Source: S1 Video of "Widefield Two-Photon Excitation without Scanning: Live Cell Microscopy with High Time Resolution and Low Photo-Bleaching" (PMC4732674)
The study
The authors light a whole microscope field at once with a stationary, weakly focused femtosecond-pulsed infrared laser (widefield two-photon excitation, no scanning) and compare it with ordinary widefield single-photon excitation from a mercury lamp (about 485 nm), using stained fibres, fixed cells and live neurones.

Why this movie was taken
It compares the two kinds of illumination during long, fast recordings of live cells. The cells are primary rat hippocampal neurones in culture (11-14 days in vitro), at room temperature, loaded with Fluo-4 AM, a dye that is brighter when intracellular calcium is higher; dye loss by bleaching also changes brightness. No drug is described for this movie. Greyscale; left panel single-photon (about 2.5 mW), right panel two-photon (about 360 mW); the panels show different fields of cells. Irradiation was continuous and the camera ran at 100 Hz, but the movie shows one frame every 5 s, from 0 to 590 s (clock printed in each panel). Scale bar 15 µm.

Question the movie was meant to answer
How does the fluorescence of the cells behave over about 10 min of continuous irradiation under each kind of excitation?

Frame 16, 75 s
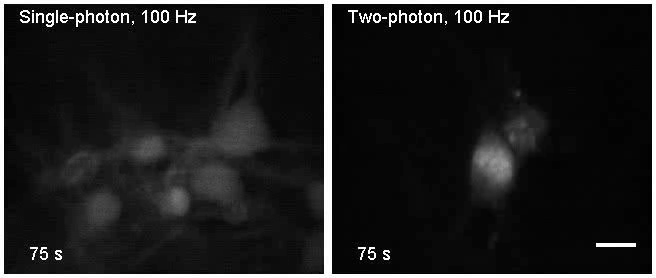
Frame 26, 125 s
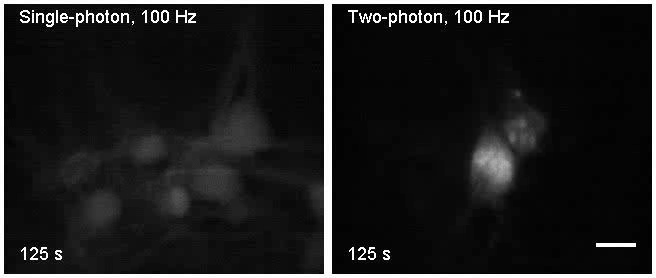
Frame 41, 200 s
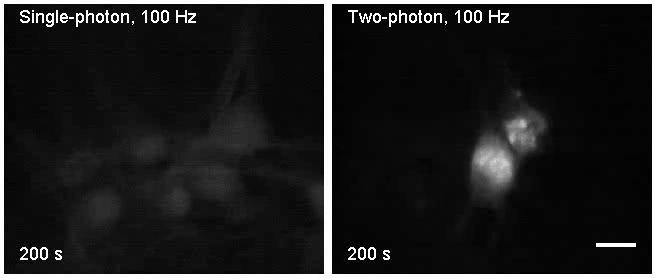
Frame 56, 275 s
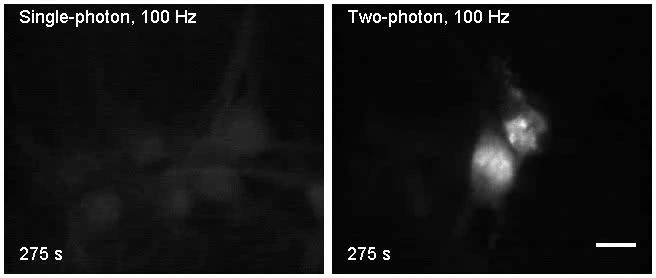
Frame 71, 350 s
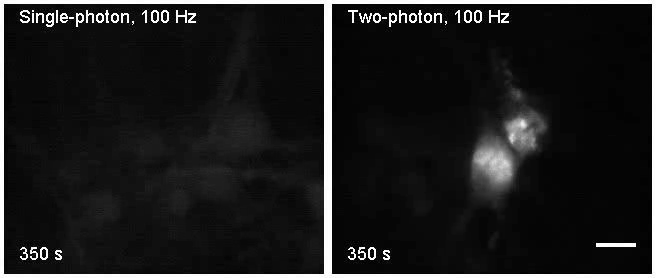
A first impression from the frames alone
The mottled neurone brightens after a long delay in a steep step that stops abruptly and never reverses, resembling delayed calcium deregulation. Seen: the cell stays level for about 110 s of constant irradiation, starts to rise, climbs steeply from about 175 to 220 s to roughly two and a half times its start, then stops. It stays near twice its start to the end. The touching soma gains only about 15% from 125 to 200 s, so a change in laser power cannot explain the climb. Established knowledge: neurones under excitotoxic or oxidative load can hold calcium for a latent period and then lose control in a late, sustained rise. Inference: accumulated light dose may have pushed an already stressed cell (it was mottled at the start) past a threshold. Fluorescent photoproducts, dye unquenching or redistribution, and spontaneous deterioration remain possible. The background describes no such delayed, cell-specific change.

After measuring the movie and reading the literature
A neurone brightens late during infrared imaging
Under constant infrared laser light, one nerve cell stayed level for about 100 seconds, then brightened to about 2.4 times its start and stayed bright, while two neighbours brightened earlier and a process beside it brightened later; why this happened was not tested.

What cannot be tested comes first: nothing here shows that the signal is calcium, that light caused it, or that it repeats. It is one cell, and the other two movies (10 and 60 s) are shorter than its delay.

The step itself is real. Of three visible cell bodies in the two-photon field, one, the mottled soma, stays level within about 3% for 100 s, leaves baseline at about 105 s, climbs fastest near 200 s and stops at 220-225 s at 2.4 times its start. It peaks at 2.46 times and ends at 1.92. Compression refreshes the picture every 60 s and makes small false jumps, but refreshed frames alone show the same climb. The outline does not move.

The change is not confined to this cell. The touching smooth soma gains about 70%, half of it by about 120 s, and a dim cell to the left nearly triples. The mottled cell differs in delay and steepness. A process above it brightens later, at about 225-270 s, and becomes spotted; boxes beside it stay dark and spotless, so this is not stray light. The outward order is only approximate, because the distal parts are faint and some early timing values are erratic. Another process, at lower right, did not brighten.

Three timings in one field exclude laser power. The paper's fixed FITC cells and primuline fibres only dim under two-photon light, which argues against an optical or purely photochemical rise, though the dyes differ. Dye release from organelles remains possible, given the mottling and uneven gain. A sustained calcium rise helped by light is favoured, at about even odds. Delayed calcium deregulation is a narrower claim, tied to glutamate overload and mitochondrial collapse, neither measured here. The plateau may be dye saturation.

Two facts count against a light-dose threshold. The paper's largest mean two-photon rise, 68%, is at its lowest power. And mottled cells in S2 stayed flat while one in S3 lost more than half its signal, although both were watched only briefly.

The paper partly covers this: it prints the field at 0 and 590 s, plots a mean rise of 37% with a wide spread, and says light-induced baseline increases are poorly understood. It gives no single-cell course. Fluorescence rise as a sign of multiphoton damage is known (PMC4208781). What remains is one clear time course, a caution that lack of bleaching need not mean an undisturbed cell.

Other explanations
(a) Spontaneous or network calcium elevation, not caused by light: about 20%. For: cultures fire spontaneously, S3B shows a high steady level, and power does not order the averages. Against: S3A events last seconds and return.
(b) Dye redistribution, unquenching from organelles or late ester cleavage: about 15%. For: mottled pattern, uneven gain (core 2.7x, right rim 2.0x), rising fine contrast (0.13 to 0.165). Against: pattern correlation stays 0.93-0.99 and a process rises too.
(c) Photo-activated dye or fluorescent photoproducts: about 10%. For: cumulative and spotty in PMC4208781. Against: stops abruptly under constant light; none in fixed FITC cells, though that is a different dye.
(d) Focus or swelling in z: about 4%. For: contrast rises in this cell only. Against: edges do not move.
(e) Laser power, scaling or compression: about 1%.

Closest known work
Nearest: PMC4732674 (source, opened): same field and an averaged rise; no single-cell latency or step.
PMC4208781 (passages opened): cumulative multiphoton exposure gives a delayed fluorescence rise as a damage marker, and cites basal-fluorescence rises with dyes in cortical neurones as photodamage. Same: delayed rise. Differs: scanned, label-free, gradual, present in frozen sections.
PMC9313431 (passages opened): delayed calcium deregulation at random times per cultured neurone. Differs: glutamate, low-affinity Fluo-4FF.
PMC12502544 (passages opened): beads with high calcium after NMDA. Differs: no light trigger.
PMC2324058 (abstract only): focused femtosecond light triggers calcium waves.
PMC1300503 and PMC1301392: not readable.
Left as new: only the single-cell time course (latency, step, plateau) and later spotting of 1 process under unscanned two-photon light.

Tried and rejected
Laser fluctuation, drift, saturation and stray light from the soma were checked and rejected. Keyframes explain small jumps only. Area at a relative threshold fell from about 1,414 to 1,150 px, but fixed edges show uneven brightening, not shrinkage. A single-photon counterpart (one spot brightening about 1.4x while cells bleach) is too faint to count. Dose dependence cannot be tested in the movies; the paper's averages speak against a simple one.

